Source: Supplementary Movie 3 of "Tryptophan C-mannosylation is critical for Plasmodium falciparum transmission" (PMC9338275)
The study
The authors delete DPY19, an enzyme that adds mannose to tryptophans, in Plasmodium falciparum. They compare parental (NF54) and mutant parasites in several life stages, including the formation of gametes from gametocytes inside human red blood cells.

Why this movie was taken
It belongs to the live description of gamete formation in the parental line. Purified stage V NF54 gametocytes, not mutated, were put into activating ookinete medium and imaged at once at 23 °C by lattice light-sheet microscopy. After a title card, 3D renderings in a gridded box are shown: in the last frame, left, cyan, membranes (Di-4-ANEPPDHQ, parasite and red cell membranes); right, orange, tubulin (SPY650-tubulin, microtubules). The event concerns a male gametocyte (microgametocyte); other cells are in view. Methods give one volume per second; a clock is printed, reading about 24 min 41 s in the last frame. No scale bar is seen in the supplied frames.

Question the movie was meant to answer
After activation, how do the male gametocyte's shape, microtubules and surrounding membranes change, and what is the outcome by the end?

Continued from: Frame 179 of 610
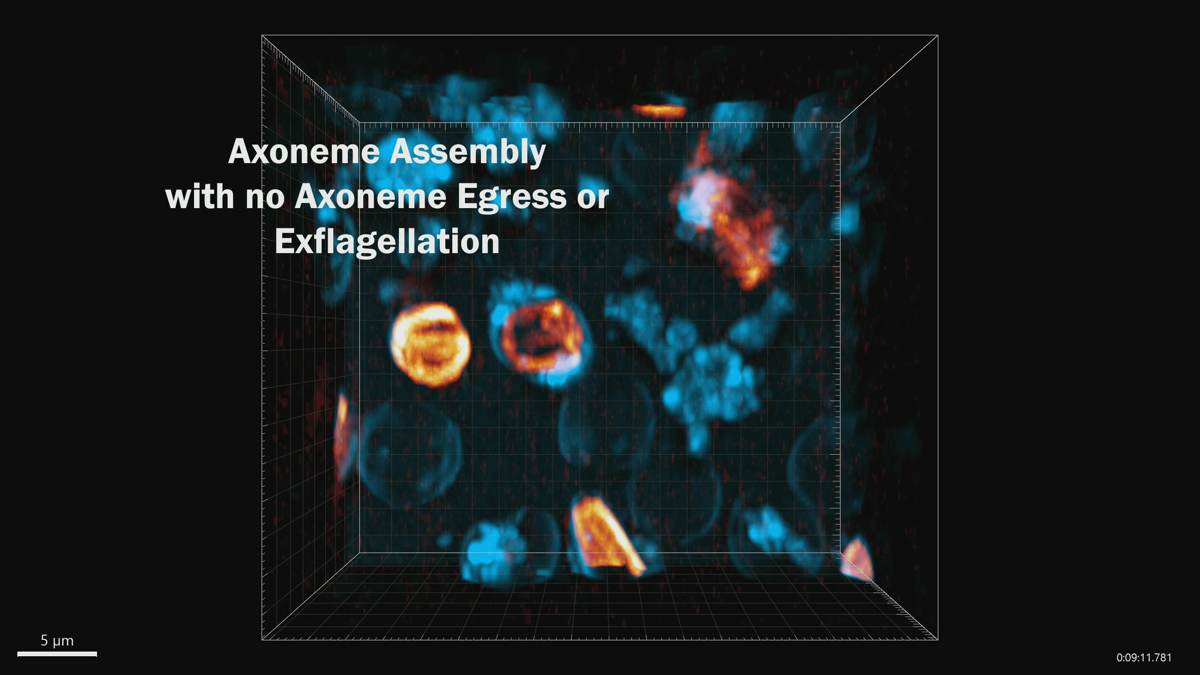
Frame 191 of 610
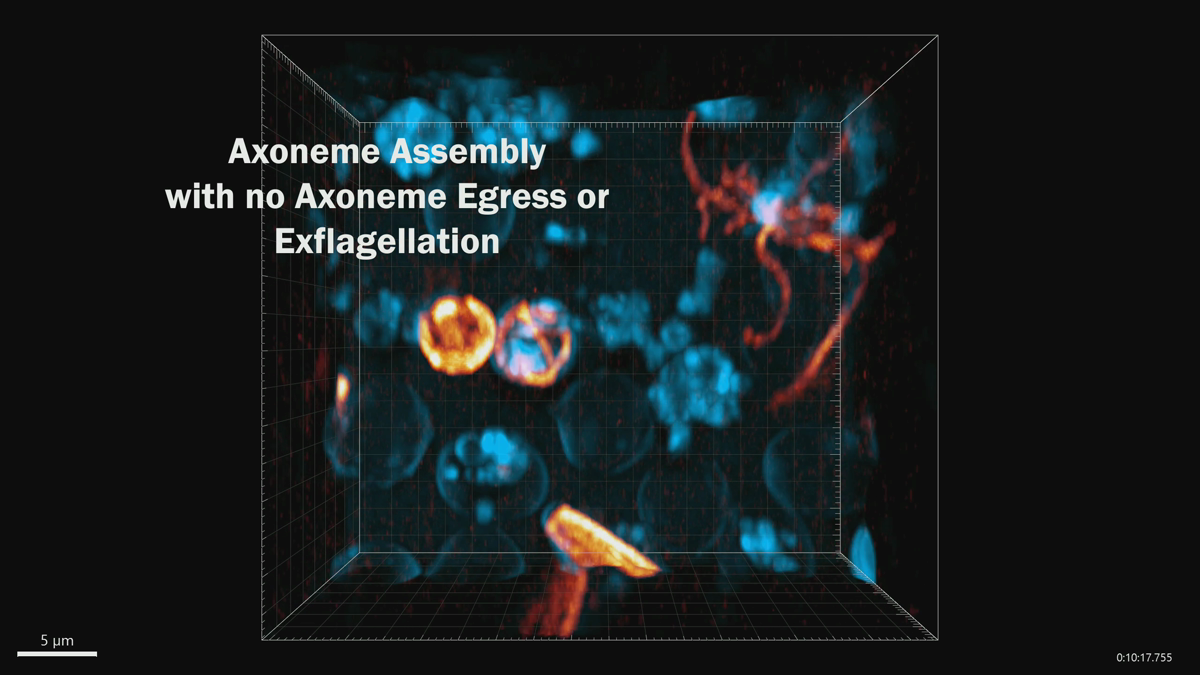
The other looped cell is exflagellating, which identifies it as a male and confirms that its axonemes had been activated. Its band at 9 min 12 s springs back into a loop with loose ends, then frays. By 9 min 48 s several tubulin filaments radiate from it, and by 10 min 18 s at least five are visible, one about 10 µm long. Axonemes already built in the cytoplasm have uncoiled; growing such lengths in half a minute is implausible. Their changing bends suggest beating. This cell's surrounding envelope had already broken into fragments at about 3.5 min, so the way out was probably open well before the axonemes moved. The Di-4-ANEPPDHQ-rich hub is probably the residual body.

The outlined male shares these conditions, so they permit egress; any failure lies in that cell. Its loop now shows crossing bundles, through either rotation or rearrangement, but it stays compact with nothing projecting. Its envelope is less distinct around the tubulin, without clear rupture.

The bright sphere remains round and now touches the outlined male.

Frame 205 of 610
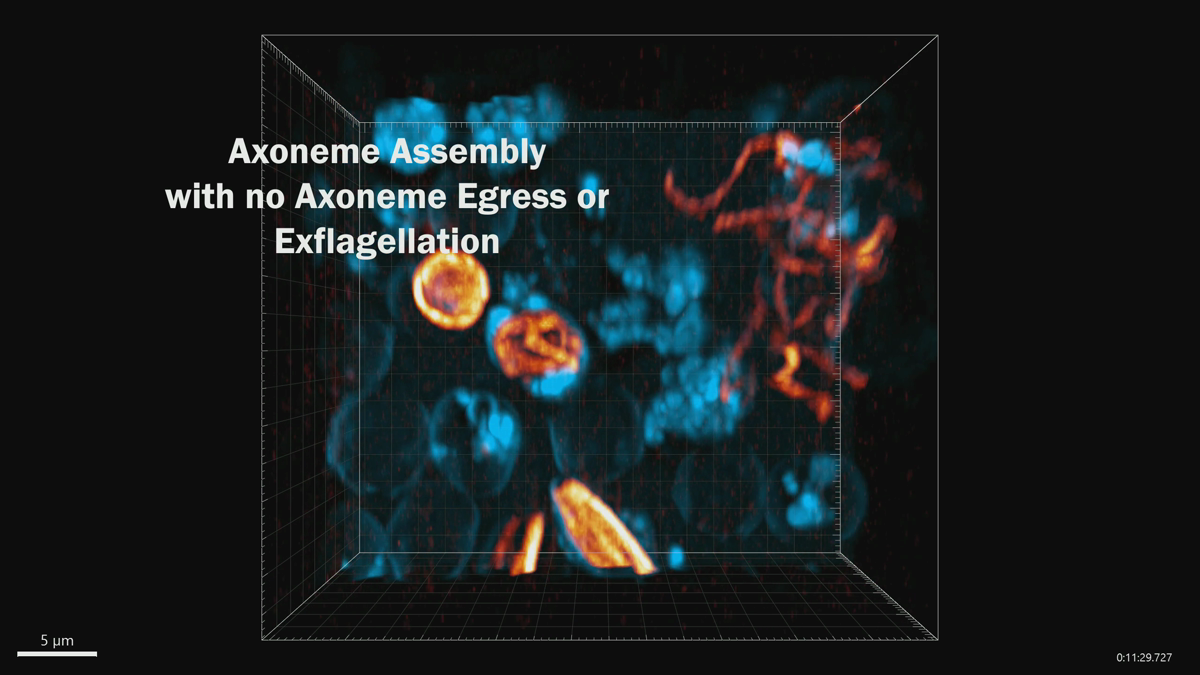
The outlined male still holds its axonemes inside while the other male's beat freely, so assembly and exit have come apart in this cell. SPY650-tubulin shows bundles crossing and curving through its interior ever more clearly, within a compact oval that widens from about 5 to 5.7 µm. Over about 70 s the Di-4-ANEPPDHQ-rich material shifts from lying over the bundles to caps on opposite flanks. Slow rotation explains this most simply; axonemes pushing the cell contents aside is possible. No filament projects. The bright sphere has moved away, so their contact was only a collision.

The exflagellating male's filaments change bend and position throughout, which fits continued beating. By 11 min 30 s they spread wider, and some lie several micrometres from the membrane-rich hub, which looks fragmented. Gametes may be detaching, but no clean separation is resolved.

Two gametocytes at the volume edge keep straight sides, so their cortical cages probably remain intact.

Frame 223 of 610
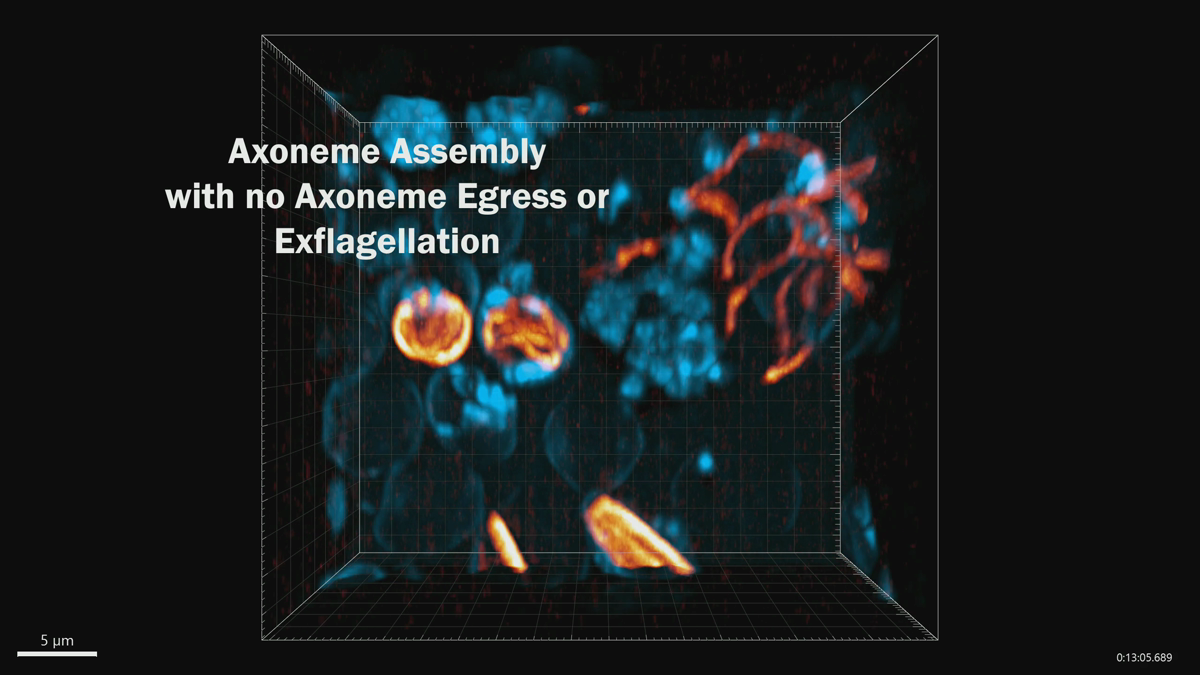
The outlined male's axonemes are probably moving inside a cell they cannot leave. Between about 11 min 50 s and 13 min, SPY650-tubulin bundles change from a crossing, angular pattern to long curves spanning the cell. Meanwhile, the Di-4-ANEPPDHQ-rich caps stay on roughly the same flanks. This weakens my earlier preference for whole-cell rotation: the bundles seem to shift relative to the rest of the cell, as confined beating or sliding could make them do, though turning about the axis through the caps would look similar. The cell stays about 5 µm across, and nothing projects, so motility, if present, has not opened the way out.

The other male keeps exflagellating. Its filaments keep changing curvature, and most again converge on the membrane-rich hub, so wholesale detachment now looks less likely. One tubulin segment of about 4–5 µm lies apart near the neighbouring cell cluster by 13 min 6 s. It could be a freed gamete or part of a filament only partly resolved.

The bright sphere keeps its cortical rim, and the edge-cut gametocytes remain straight-sided.

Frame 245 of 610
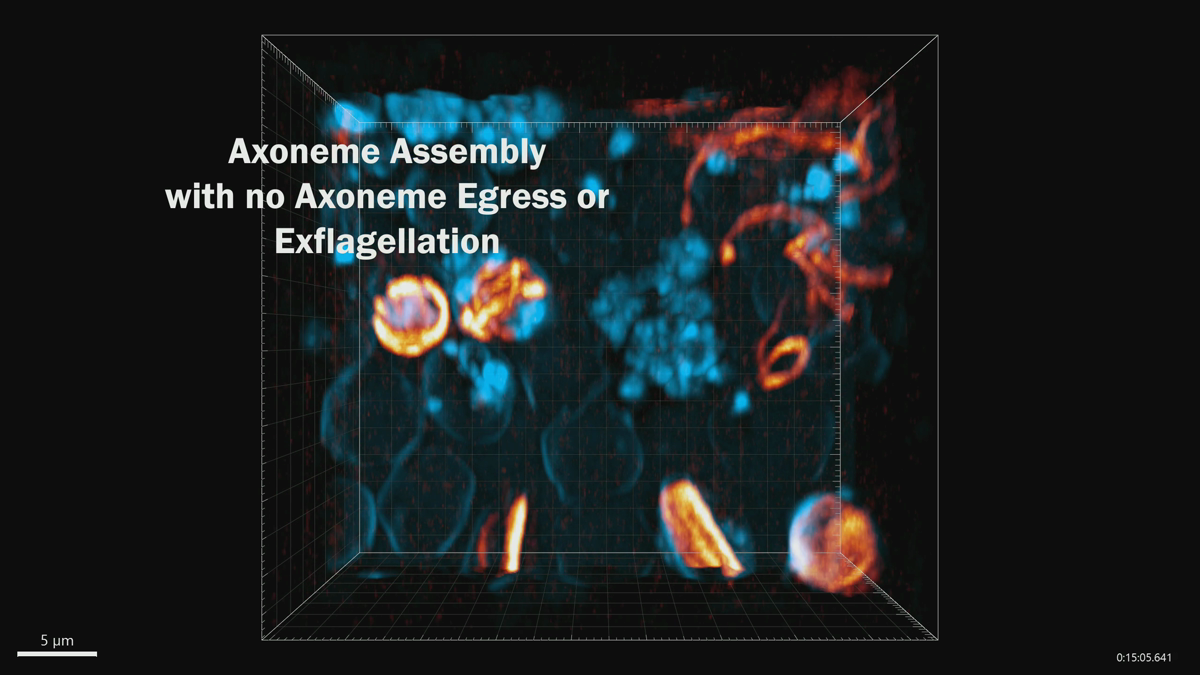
The outlined male still confines its axonemes. Its SPY650-tubulin bundles separate into clearer, straighter rods that cross at changing angles, yet the cell stays about 5 µm across with nothing projecting. The Di-4-ANEPPDHQ-rich material shifts from above and below the bundles to another flank, so whole-cell rotation is again a fair explanation alongside confined beating. An intact enclosing membrane is probable but not resolved.

The bright sphere's rim, previously continuous, becomes a C shape from about 13 min 30 s and stays gapped. Its cortical cage may be breaking down locally, or rotation may have exposed a gap; axonemes are still not evident.

The exflagellating male's filaments keep moving, but one folds into a loop that barely changes from 14 min 42 s to 15 min 6 s, so beating is now uneven. The isolated tubulin segment is gone by 13 min 30 s. A curved filament of about 7 µm appears briefly far from the hub at 14 min 18 s, probably a free gamete. Another rounded cell drifts in; the edge-cut gametocytes remain straight-sided.

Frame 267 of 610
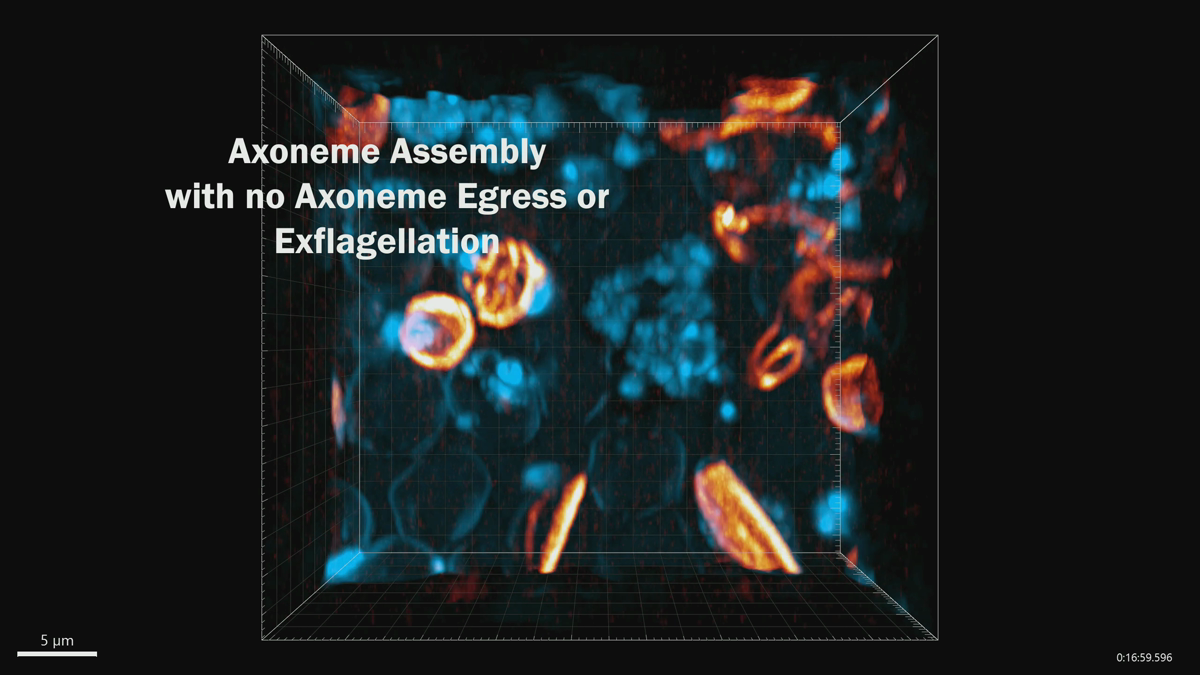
The outlined male still assembles and holds its axonemes without releasing them, now about 17 min after imaging began and well after the other male opened its host cell. SPY650-tubulin changes from short, crossing rods to longer curved bundles that sweep along the margin and across the interior by 17 min. The cell remains a compact oval with nothing projecting, and the Di-4-ANEPPDHQ-rich material stays against one flank for much of this time. Bundles shifting inside a confining membrane would fit, but a turning cell remains an alternative.

The bright sphere's rim closes again, so its earlier gap was more likely orientation than cage breakdown.

In the exflagellating male, one upper filament extends and bends while the folded loop stays nearly unchanged for two minutes. Some axonemes therefore still move, while that one has probably stalled or stuck.

One formerly edge-cut gametocyte comes into fuller view, about 9 µm long, with lengthwise tubulin streaks. It swings without bending, as expected of a rigid, intact cortical cage.

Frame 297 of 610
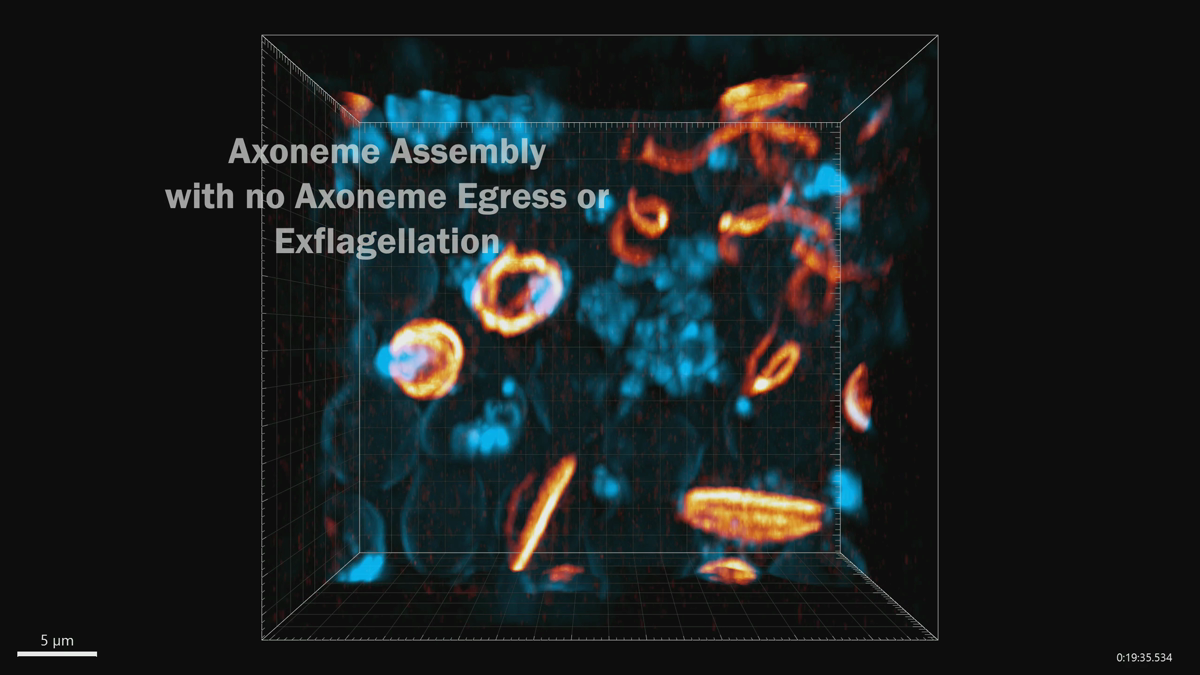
The outlined male still confines its axonemes, almost 10 minutes after the other male began exflagellating under the same conditions. Its SPY650-tubulin bundles cross at changing angles until about 18 min 20 s; by 18 min 50 s they lie in a thick, nearly closed ring about 5.5–6 µm across, around a dark centre, and they hold this form to 19 min 35 s. Axonemes pressed against the inside of a confining boundary would look like this, but so would a coil turned to face the viewer, and the switch within half a minute favours turning. The Di-4-ANEPPDHQ cap stays near one flank but comes to overlap the ring, which also suggests some rotation. No filament leaves the cell, so the stall is probably at membrane opening or axoneme release rather than assembly.

In the other male's region, a filament reaches toward the neighbouring cell cluster, bends and ends as a curl, showing continued motility; whether it is a free gamete is unclear. The folded loop still barely changes, supporting a stall.

The bright sphere keeps its rim. The 9 µm gametocyte swings but stays straight, so its cortical cage remains rigid.

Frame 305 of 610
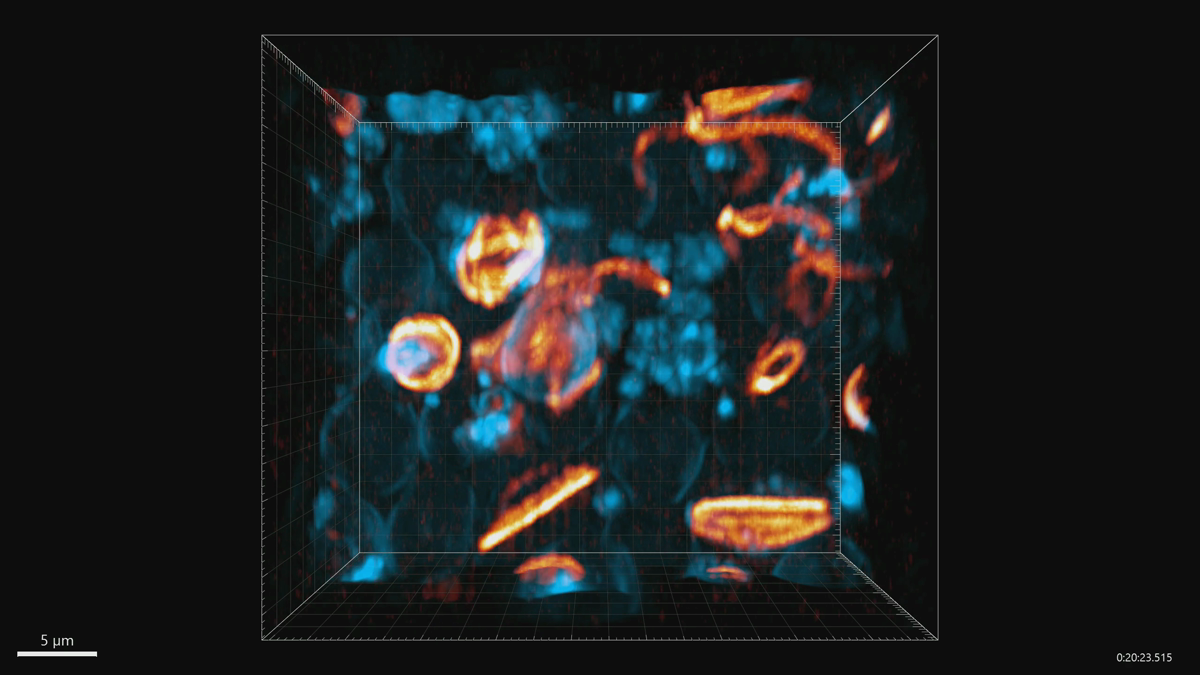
Another parasite that is probably exflagellating has entered the volume beside the outlined male. Its place held almost nothing at 19 min 35 s, with only faint signal by 20 min. At 20 min 12 s faint, curved streaks of SPY650-tubulin sweep between the cells as far as the edge gametocyte, and at 20 min 23 s blurred material fills the space, with a curved arm of about 5 µm and a left-hand projection. A short straight bar beside them could be another filament or the edge of a second cell being dragged along. Building these in under 30 s is implausible, so the axonemes were already made, and beating or swimming probably brought the cell in; the blur fits fast motion. A thin Di-4-ANEPPDHQ outline overlaps the tubulin. It may be a host ghost or a red cell snagged by the flagella, as exflagellating males are known to bind red cells.

The outlined male is nudged away, and its ring now shows an upper gap and crossing bundles. Turning after contact explains this best; nothing clearly projects, so egress still fails.

The curled filament uncoils by 20 min and then leaves its place, strengthening the case for a free, motile gamete. The bright sphere is unchanged, and the edge gametocytes still swing as rigid bodies.

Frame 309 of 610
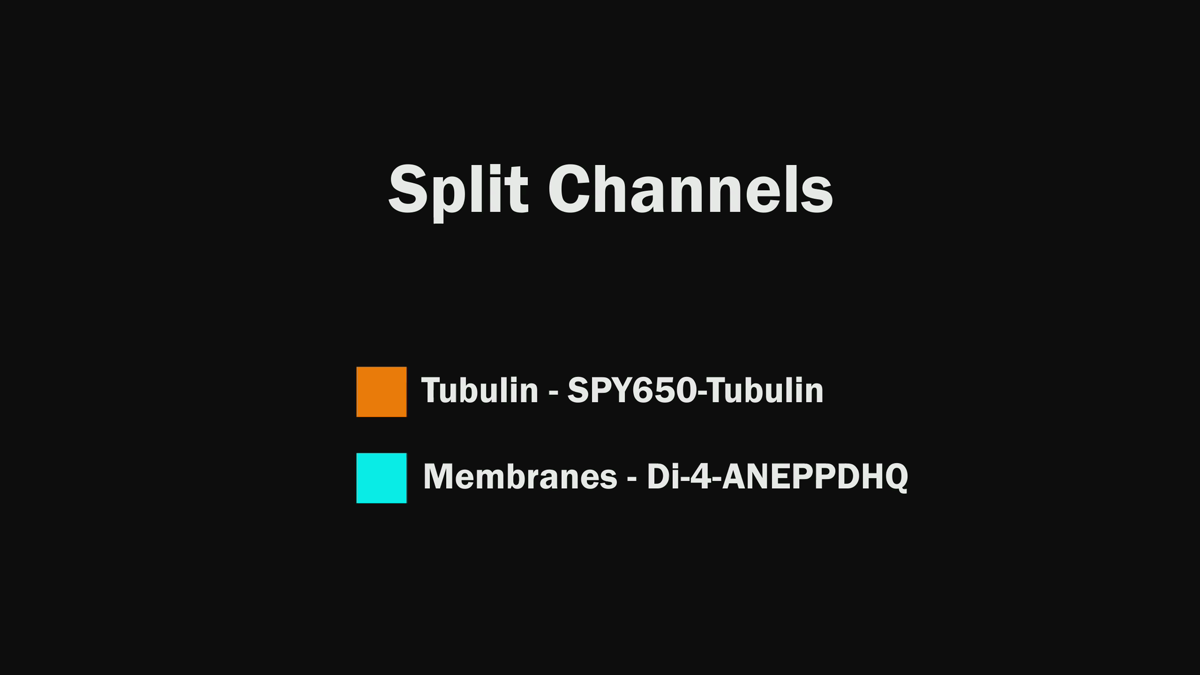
No cell is visible here, so nothing new can be said about the parasites. When last seen, at 20 min 23 s, the outlined male still held its axonemes in a compact body, long after another male had exflagellated in the same medium. In this cell, axoneme assembly has therefore gone ahead without exit.

Showing the two labels separately should help where bright SPY650-tubulin may have hidden faint membranes. A continuous Di-4-ANEPPDHQ outline around the bundles would support confinement, and bundles shifting while the membrane caps stay still would favour trapped beating over whole-cell rotation. Di-4-ANEPPDHQ labels parasite and host membranes alike, so even a clear outline may not show whether the vacuole or the red cell membrane failed to open. Whether the next sequence replays these minutes or continues past them will be clear only from its clock.

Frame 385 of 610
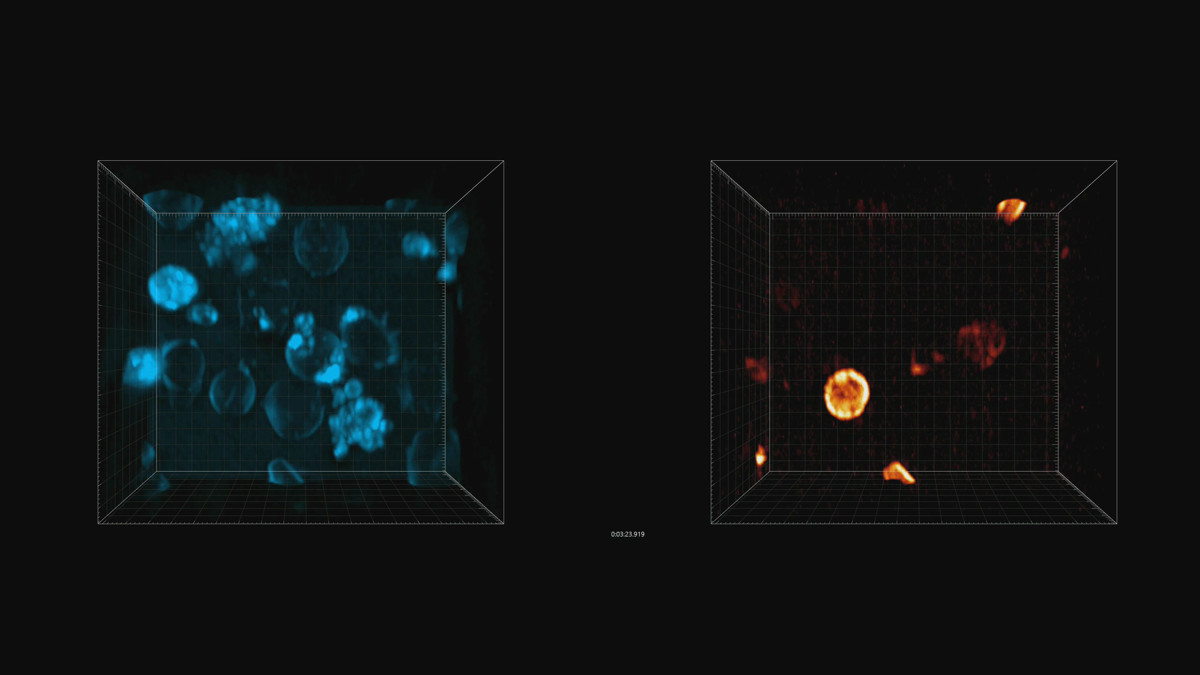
The clock has returned to the first minutes, so this replays early activation with the labels apart. The outlined male again goes from an elongated form to a near-round cell within the first minute, its outer Di-4-ANEPPDHQ membrane unbroken, and by 3 min 24 s it holds a small SPY650-tubulin crescent. In contact with it lies the male seen exflagellating later in the first showing. At 3 min 24 s that cell carries a larger, diffuse tubulin meshwork about 4 µm across inside a thin membrane ring with one intensely stained cap, so both males are still enveloped at this time, and the second is ahead in microtubule assembly.

The bright gametocyte is a tapered spindle at 1 min 6 s, a blunt oval of about 5.7 by 4.5 µm at 2 min 12 s, and nearly round, 5.6 by 4.9 µm, with a strong rim at 3 min 24 s. It therefore rounds more slowly than the male. Di-4-ANEPPDHQ now reveals what its bright tubulin hid: a faint lens-shaped membrane around the spindle, then a thin rounded outline close to the tubulin rim. Membrane and cortical cage thus change shape together. Parasite, vacuole and red cell membranes remain indistinguishable, so an outline alone does not prove that the host is intact.

